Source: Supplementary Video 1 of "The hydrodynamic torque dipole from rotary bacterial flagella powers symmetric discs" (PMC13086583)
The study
The authors 3D-print micrometre-sized, rotationally symmetric discs ("pucks", about 6 µm thick), let them settle on the bottom of a sealed glass capillary filled with swimming Escherichia coli, and track how the discs move. Some designs carry narrow chambers or a channel on the underside; others are plain.

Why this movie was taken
It shows the plain design, a disc without a channel, in a bath of motile E. coli (strain MG1655 carrying a GFP plasmid) at 6 × 10^8 cells per millilitre, in motility medium with L-serine. Single-panel fluorescence microscopy, in greyscale: the large bright disc is the autofluorescent printing resin, and the small bright rods are GFP-labelled bacterial bodies (flagella are not labelled). The dark line and dark dot on the disc are printed marks for reading its orientation. The recording covers 5 min (300 s), played at 10 times real speed; no clock is printed. Scale bar 20 µm.

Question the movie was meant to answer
How do the position and orientation of a plain symmetric disc change over minutes among swimming bacteria, and what do bacteria do when they meet it?

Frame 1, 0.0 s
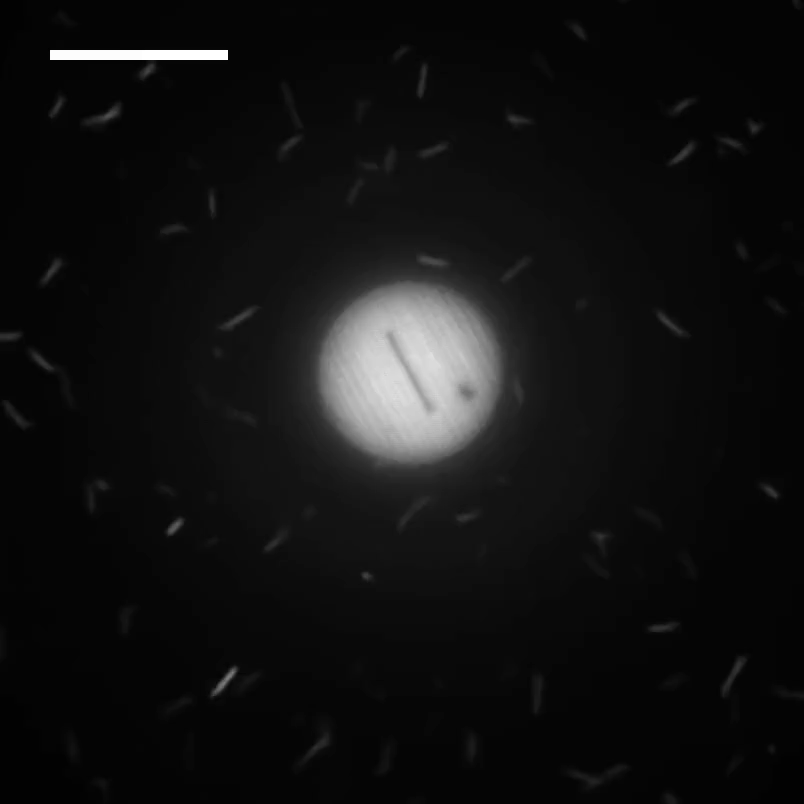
Swimming E. coli surround a passive disc about 20 µm across, several cell lengths wide, and any active push on it must come from them. Each bacterium turns helical flagella with proton-driven rotary motors. The unlabelled flagella bundle and drive the cell forward while its body counter-rotates, so the swimmer exerts no net force or torque on free fluid. At a wall, though, it can press, slide and pass on momentum. MG1655 normally alternates runs with tumbles, and near solid surfaces E. coli tends to circle (clockwise for non-tumbling cells, PMC4438609). L-serine probably feeds energy metabolism, sustaining motility without substantial growth.

The experiment asks whether many brief pushes and flows merely jostle a plain disc or add up to a steady drift or rotation. Its rotational symmetry gives no built-in handedness, but the chiral swimmers might supply one.

At the start, the cells are dispersed and point in many directions, with faint, blurred ones above or below the focal plane. They have not crowded around the disc: only a few lie close to its rim, and two of these, at the top and beside the dot, lie roughly along the edge. No bacterial body shows through the disc; one beneath it should add its GFP signal to the resin's glow, unless it is dim or out of focus. The line and off-centre dot give its starting orientation; one frame cannot show whether it or any cell is moving.

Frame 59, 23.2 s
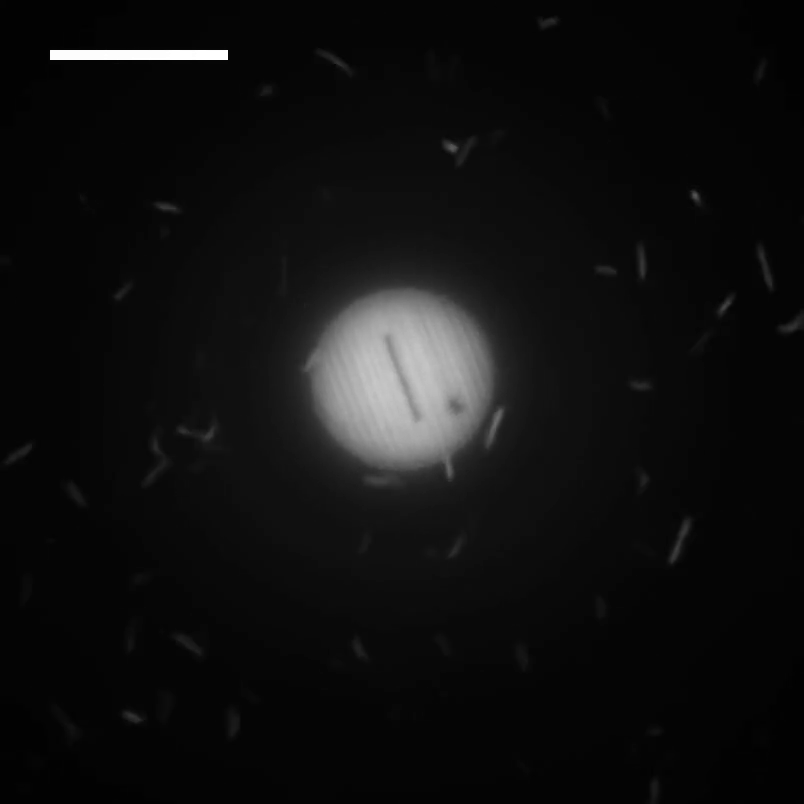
The disc is being jostled, with no steady drive yet: it turns about 8° clockwise overall and shifts roughly 1 µm, but unevenly. An early turn of about 3° reverses by 11.2 s, leaving the disc slightly behind its start, and all of the net rotation comes afterwards.

The bacteria visit its rim only briefly. Several touch it around 11.6 s, some along the edge and one roughly end-on, few remain at 19.2 s, and at 23.2 s others have arrived, including one overlapping the edge nearly radially. The convex wall probably lets swimmers slide off or tumble away, since it has no corner to hold them. A tangential contact could twist the disc and a head-on one could push it, so pushes from different sides would partly cancel.

This turn cannot be credited to the cells alone. Thermal motion could move a disc this size by a similar amount. The bacteria appear to stop at the edge, with no body showing through the disc, so cells swimming right under it are probably not the main source. Only continued clockwise turning would suggest a bias from the swimmers' chirality.

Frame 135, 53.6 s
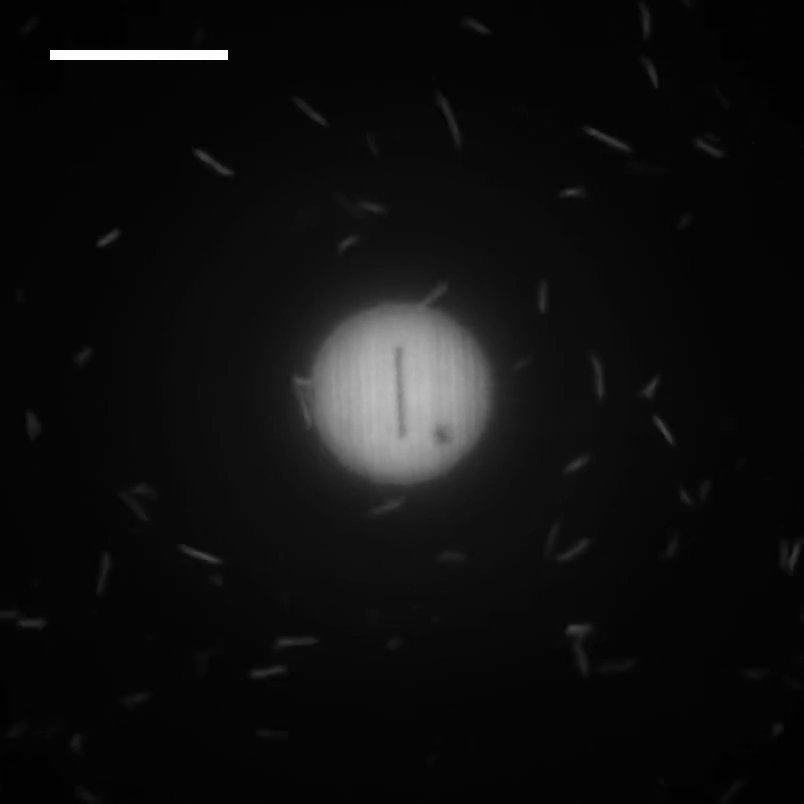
The disc now turns in one direction, which strengthens the case for a bias: it holds its angle until about 31 s, then turns clockwise by about 17° in 15 s, slightly over 1° per second, and more slowly until 52.8 s, when it begins to slip back by about 3°. The net gain is 18°. It also shifts a further 1.6 µm, a step that thermal motion could still explain. Continued rotation in the same direction is harder to attribute to Brownian motion alone for a disc this size, though one trace cannot rule it out.

Visible rim pushes do not account for it clearly. Few cells touch the edge when the turn begins, a small group visits the upper-left rim around 38 s, and cells lie along the left side late on, as rotation slows. Bacteria still come and go without accumulating.

The source of the torque is therefore open. A swimmer's body and flagellar bundle rotate oppositely, so together they could put a handed drag on a nearby wall. No body shows through the disc, however, so this would have to act at the rim, through unlabelled flagella reaching under the edge, or through passages too dim or brief to see.

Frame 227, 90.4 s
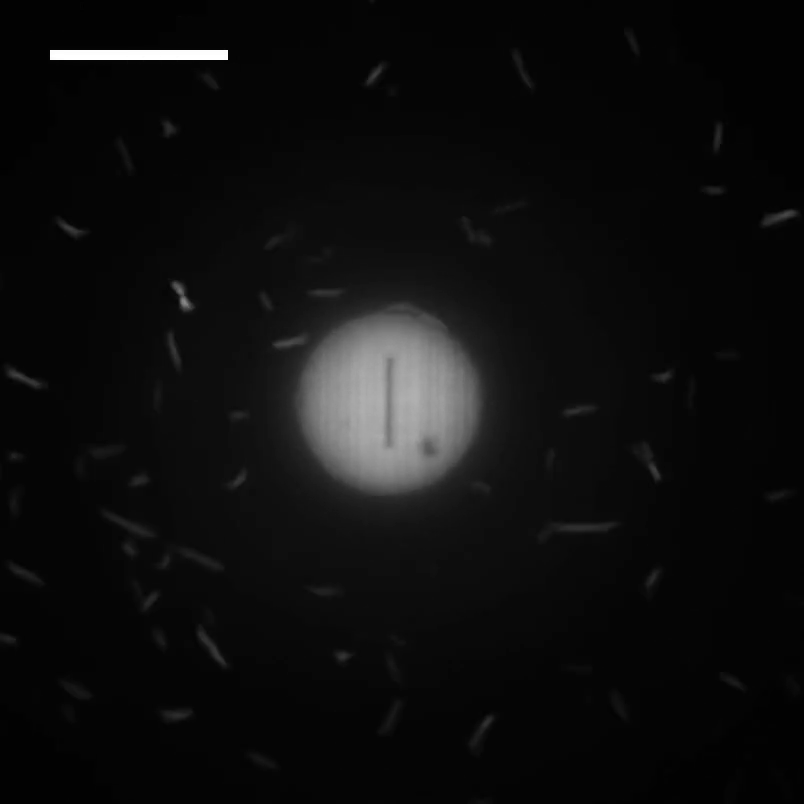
The disc's clockwise turning has nearly stalled, so the push behind it is weak or intermittent. It turns only about 3–4° in 37 s, against 18° in the previous 30 s. Most of that comes as one step of about 4° between 59.6 and 66 s, after a slight backward turn. It then creeps until about 78 s, holds, and slips back about 3° just before a small forward jump at 90.4 s. Thermal motion alone could produce this stretch, although the accumulated turn, about 30°, is still clockwise. If the swimmers' chirality does exert a torque, it probably varies with how many cells reach the disc and how they meet it.

The disc also wanders back and forth, ending about 1.6 µm away. Individual bacteria still touch changing parts of the rim, and two lie along its upper edge at 90.4 s, but no crowd builds up. Such scattered contacts probably cancel much of one another's push, which fits jostling better than sustained propulsion.

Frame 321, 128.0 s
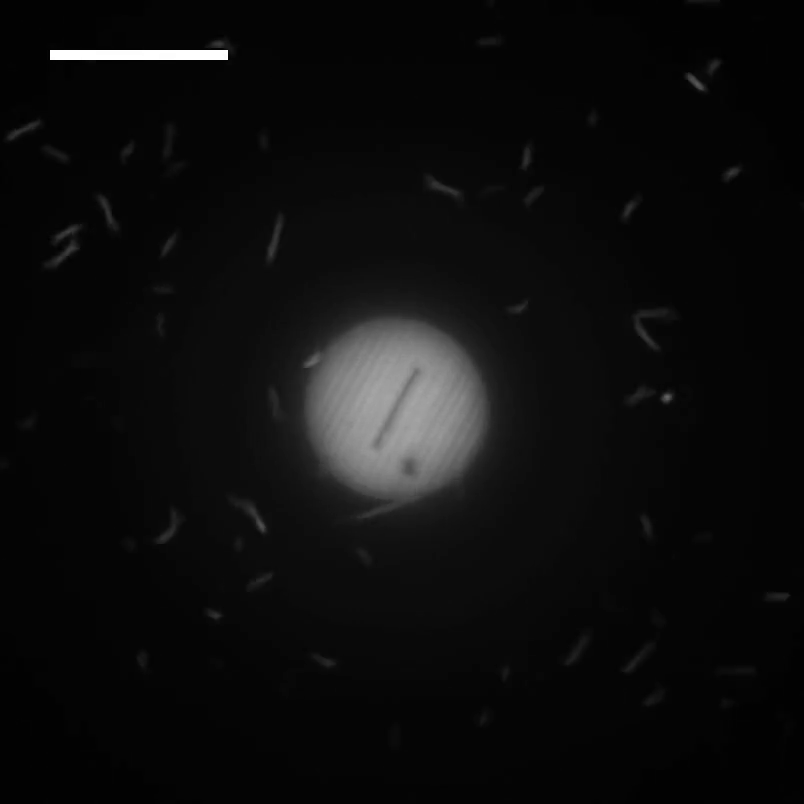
The disc has resumed clockwise turning, so the near-stall looks like a pause in a biased drive. It gains about 29° by 121.6 s, near 1° per second, despite a 3° slip around 96 s, then slips back 3–4° and has nearly recovered by 128.0 s. The clockwise total is now about 58°. For a disc this size I would estimate that thermal motion gives only some 10–20° over two minutes, so swimmer activity probably contributes, though one trace cannot prove a lasting handedness. The centre shifts only about 1 µm, so the disc turns without comparable propulsion.

Bacteria at the rim do not explain the torque simply. Few touch it as turning resumes, and contacts at different sides come and go. During the stop, an elongated cell, well over the usual length and probably the same one throughout, keeps touching the lower rim: it meets the rim end-on at 120.0 s and lies along it by 128.0 s. A long contact therefore need not drive rotation, and might even resist it.

No body shows beneath the disc. A twist with little net push would fit opposite drags from a swimmer's body and flagella, but where they act on the disc remains a guess.

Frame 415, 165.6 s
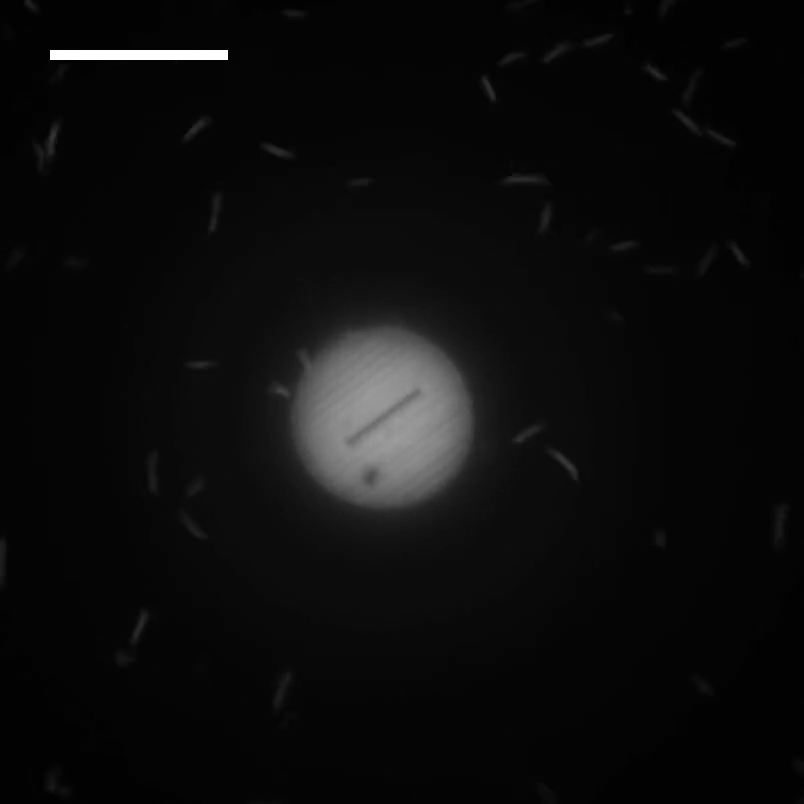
The disc's clockwise drive continues, turning it 25° in 38 s and bringing the total to about 83°. This is several times my estimate for thermal wandering, so a chiral bias from the swimmers is now the best reading. The turn advances at about 0.7° per second overall, pausing mainly between about 147 and 154 s.

Visible rim contacts again track this poorly: the disc turns early and late with few cells touching it, yet pauses with bacteria at opposite sides of its edge, and at 152.0 s with an elongated cell, about 10 µm long, bent along the top. A cell's body and flagellar bundle rotate oppositely, so close to a surface their sideways drags would twist it in the same sense whatever the cell's heading. Twists from many cells would therefore add, while pushes in random directions cancel. That would work best for swimmers beneath the disc, but none shows through it, so flagella under the edge or handed contacts at the rim are also possible.

The centre shifts nearly 2 µm, mostly after 153.2 s, a modest displacement compatible with random jostling. Two bacteria approach the upper-left rim at the end, but still no crowd forms.

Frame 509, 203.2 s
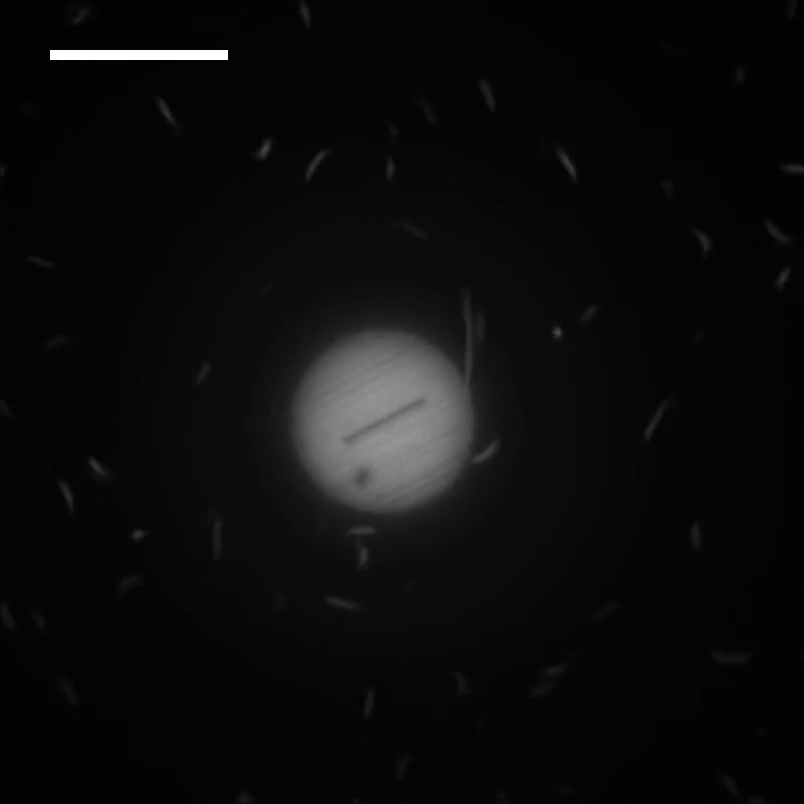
The disc's clockwise drive falters again, but the disc does not unwind. It turns about 9° in 38 s, bringing the total to about 92°. Most of that comes before 172.0 s at about 1° per second; the disc then wavers, gaining 4–5° by about 193 s and losing 3–4° by 202 s. Thermal motion could account for this wavering. A pause without sustained reversal fits a one-way torque that comes and goes.

The disc is not stuck to the floor during the pause. Its centre moves about 1 µm by 178 s and then partly returns, leaving a net shift under 0.5 µm, so it remains free to move while nothing twists it strongly.

Bacteria keep visiting during the pause, with a pair at the left rim at 196.8 s. An elongated cell about 10 µm long meets the upper-right rim end-on at 202.4 s and lies almost tangent to it at 203.2 s. It changes direction as one piece, so it is probably a single undivided cell rather than neighbours in line, yet little turning accompanies it. These contacts again look too brief or poorly coordinated to drive steady rotation.

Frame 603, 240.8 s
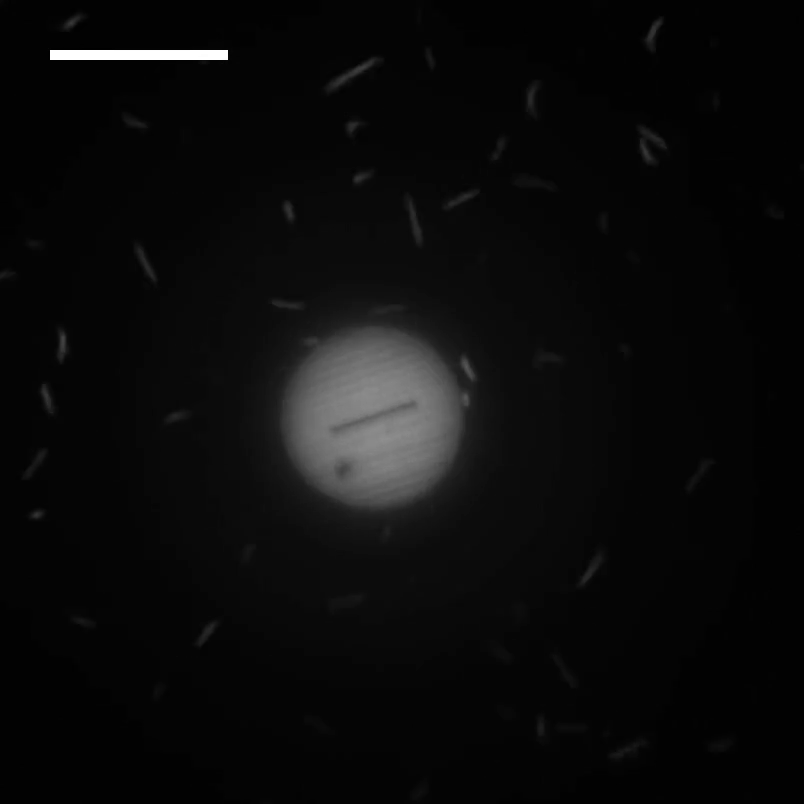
The disc's clockwise drive switches back on after almost a minute of little turning. The disc creeps and wavers by up to about 4°, gaining about 3° by 228 s, then turns 6–7° in 12 s, roughly 0.5° per second, with most of the gain in the last few seconds. The total is just over 100°. It resumes in the same direction, somewhat slower than before, as expected if a handed torque from the swimmers is intermittent rather than lost, probably as the number or arrangement of cells meeting the disc changes.

The disc also drifts about 1.2 µm, with over half of that between about 218 and 224 s, while its angle hardly changes, so pushes that shift it and the torque that turns it can act separately.

The long cell has left the rim by 209.6 s. A loose group visits the upper right at 215.6 s without turning the disc. Only one or two cells touch the edge as rotation restarts, and several gather on both sides at 231.2 s. Rim visits thus remain brief, and no single contact marks the restart.

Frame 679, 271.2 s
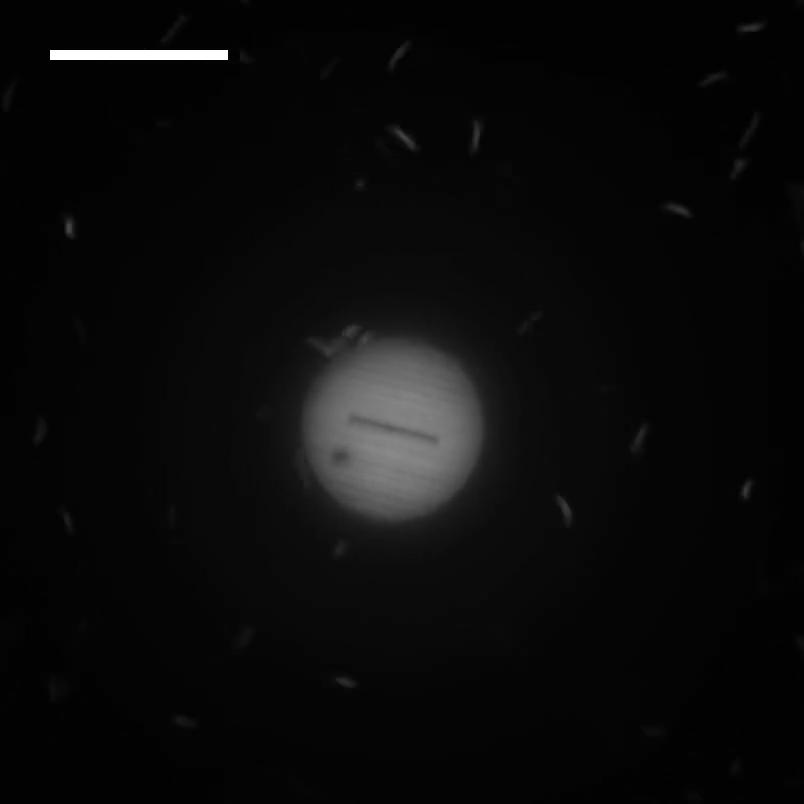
The disc's clockwise drive gives its strongest burst so far. The disc turns about 32° in 30 s, for a total near 134°, and almost all of that falls between 250.8 and 267 s. It hardly turns before then, averages about 3° per second from 254.4 to 261 s, with a peak near 8° per second just after 256.0 s, then slows to about 1° per second and stops. A swing this fast and large is well beyond thermal turning, and its direction again supports a handed, intermittent torque.

Unlike the earlier turns, this one comes with a sizeable push: the disc moves about 1.5 µm during the fastest turn and roughly 2.5 µm overall. That points to an off-centre shove from cells at the rim, perhaps added to a handed twist. Several bacteria touch the upper and lower rim as the turn begins, cells keep meeting the lower rim nearly end-on from 252.8 to 256.8 s, and others press at the upper right at 257.6 s. Since contacts can pass between frames, the cell responsible cannot be singled out. The small group at the upper-left rim at 271.2 s accompanies no turning, and cells have not accumulated.

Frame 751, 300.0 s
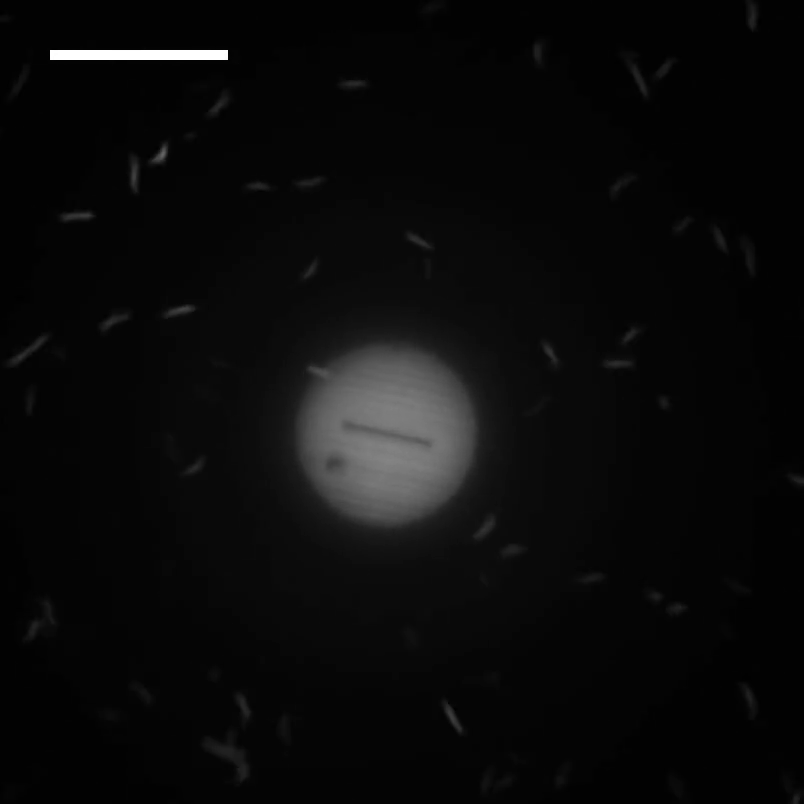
The disc's clockwise drive switches off for most of the last half minute, and the disc turns backward more than in any earlier interval. It slips anticlockwise about 4° by 280.8 s and 7° by 288.0 s, then regains 6° and ends about 1° behind where it began. Its centre shifts about 1 µm. Thermal motion and uncoordinated bacterial pushes could account for both, so pauses do allow slight unwinding.

Rim contacts are mostly brief. The upper-left group has left by 276.0 s, two cells lie along the upper edge at 280.8 s, and an elongated cell about 10 µm long meets the upper-right rim end-on at 290.4 s, lies along the right rim at 291.2 s and is gone by 295.2 s. One cell, however, stays nosed against the upper-left rim at the same place from 297.6 s to the end. None starts sustained turning.

Over five minutes the disc has turned a little over 130° clockwise, in bursts, while its centre has moved about 7 µm and no crowd of cells has formed. That favours an intermittent handed torque from the swimmers. Where they apply it is unclear, since no bacterial body shows beneath the disc, and this movie includes no replicate discs.

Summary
Swimming E. coli keep this plain disc out of thermal equilibrium, and its clearest response is one-way rotation in bursts. It turns about 27° clockwise by 53.6 s, 83° by 165.6 s, just over 100° by 240.8 s and about 133° by 300 s. Sustained turns (about 31–53, 90–122, 128–172, 229–241 and 251–267 s, the last briefly reaching 8° per second) alternate with pauses and back-turns, the largest nearly 10° between 267 and 288 s. Most bacteria visit the rim briefly, and cells are no denser beside it than in the open bath.

Each swimmer's body and flagellar bundle rotate oppositely, so close to the disc they could twist it in the same sense whatever their heading, while their pushes largely cancel. Cells swimming beneath would do this best, but no body shows more than about 0.6 µm inside the rim at any time, although the glow of most bath cells would be bright enough to see there. The torque may therefore come from the rim, from unlabelled flagella under the edge or from rare or dim passages; this is a guess. Small shifts did add up: the disc ends about 7 µm from its start, mostly displaced one way.

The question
The movie answers this partly. The orientation of a plain disc changes persistently, about 133° clockwise in five minutes (0.4° per second); the line and dot show this at 0, 53.6, 165.6, 240.8 and 300 s. Thermal motion alone, which I estimate at about 15–30°, is unlikely to explain it. In another movie of this study, a disc holding bacteria in four chambers turns the same way at about 10° per second, over 20 times faster, so the plain disc's drive is weak. Its position changes irregularly, with a net shift of about 7 µm, about a third of its diameter; jostling or slow drift could account for that. Bacteria meet the rim tangentially or end-on and mostly soon leave (53.6 and 165.6 s), though an elongated cell appears to stay about 8 s or more (120.0–128.0 s) and one nosed cell at least 2.4 s (to 300 s). Five same-direction turns favour a handed torque over unbiased active jostling, but one disc and no control without motile bacteria leave its origin and generality open.

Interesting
1. The drive switches on and off. Rim contacts are only slightly more common during turns than pauses (about 1.5 against 1.2 cells per frame) and show no handed tilt, so they explain little. Perhaps flagella under the edge, unseen passages or varying floor friction matter. I am fairly sure of the bursts, but unsure of the cause. In this study's channelled disc, one swimmer crossing turned the disc about 3° clockwise and then about 1° back. Label flagella, image the gap beneath a non-fluorescent disc, and compare many discs with paralysed (ΔmotA) and smooth-swimming (ΔcheY) cells.

2. The disc's net movement is mostly toward one side: its centre shifts that way by 53.6 s, again by 165.6 s and again by 300 s. Active jostling, a tilted floor or slow flow could do this. Confidence in the shift is high, in directed drift low. Track several discs and inert beads, level or tilt the capillary, and repeat with non-motile cells.

3. Some rods are unusually long, about 10 µm at 152.0, 203.2 and 290.4 s. Those at 203.2 and 290.4 s change direction as one piece over successive frames, so they are probably late-dividing or filamentous cells rather than neighbours aligned by chance. Confidence is moderate. A membrane stain would reveal septa, and faster imaging would show whether they push harder.

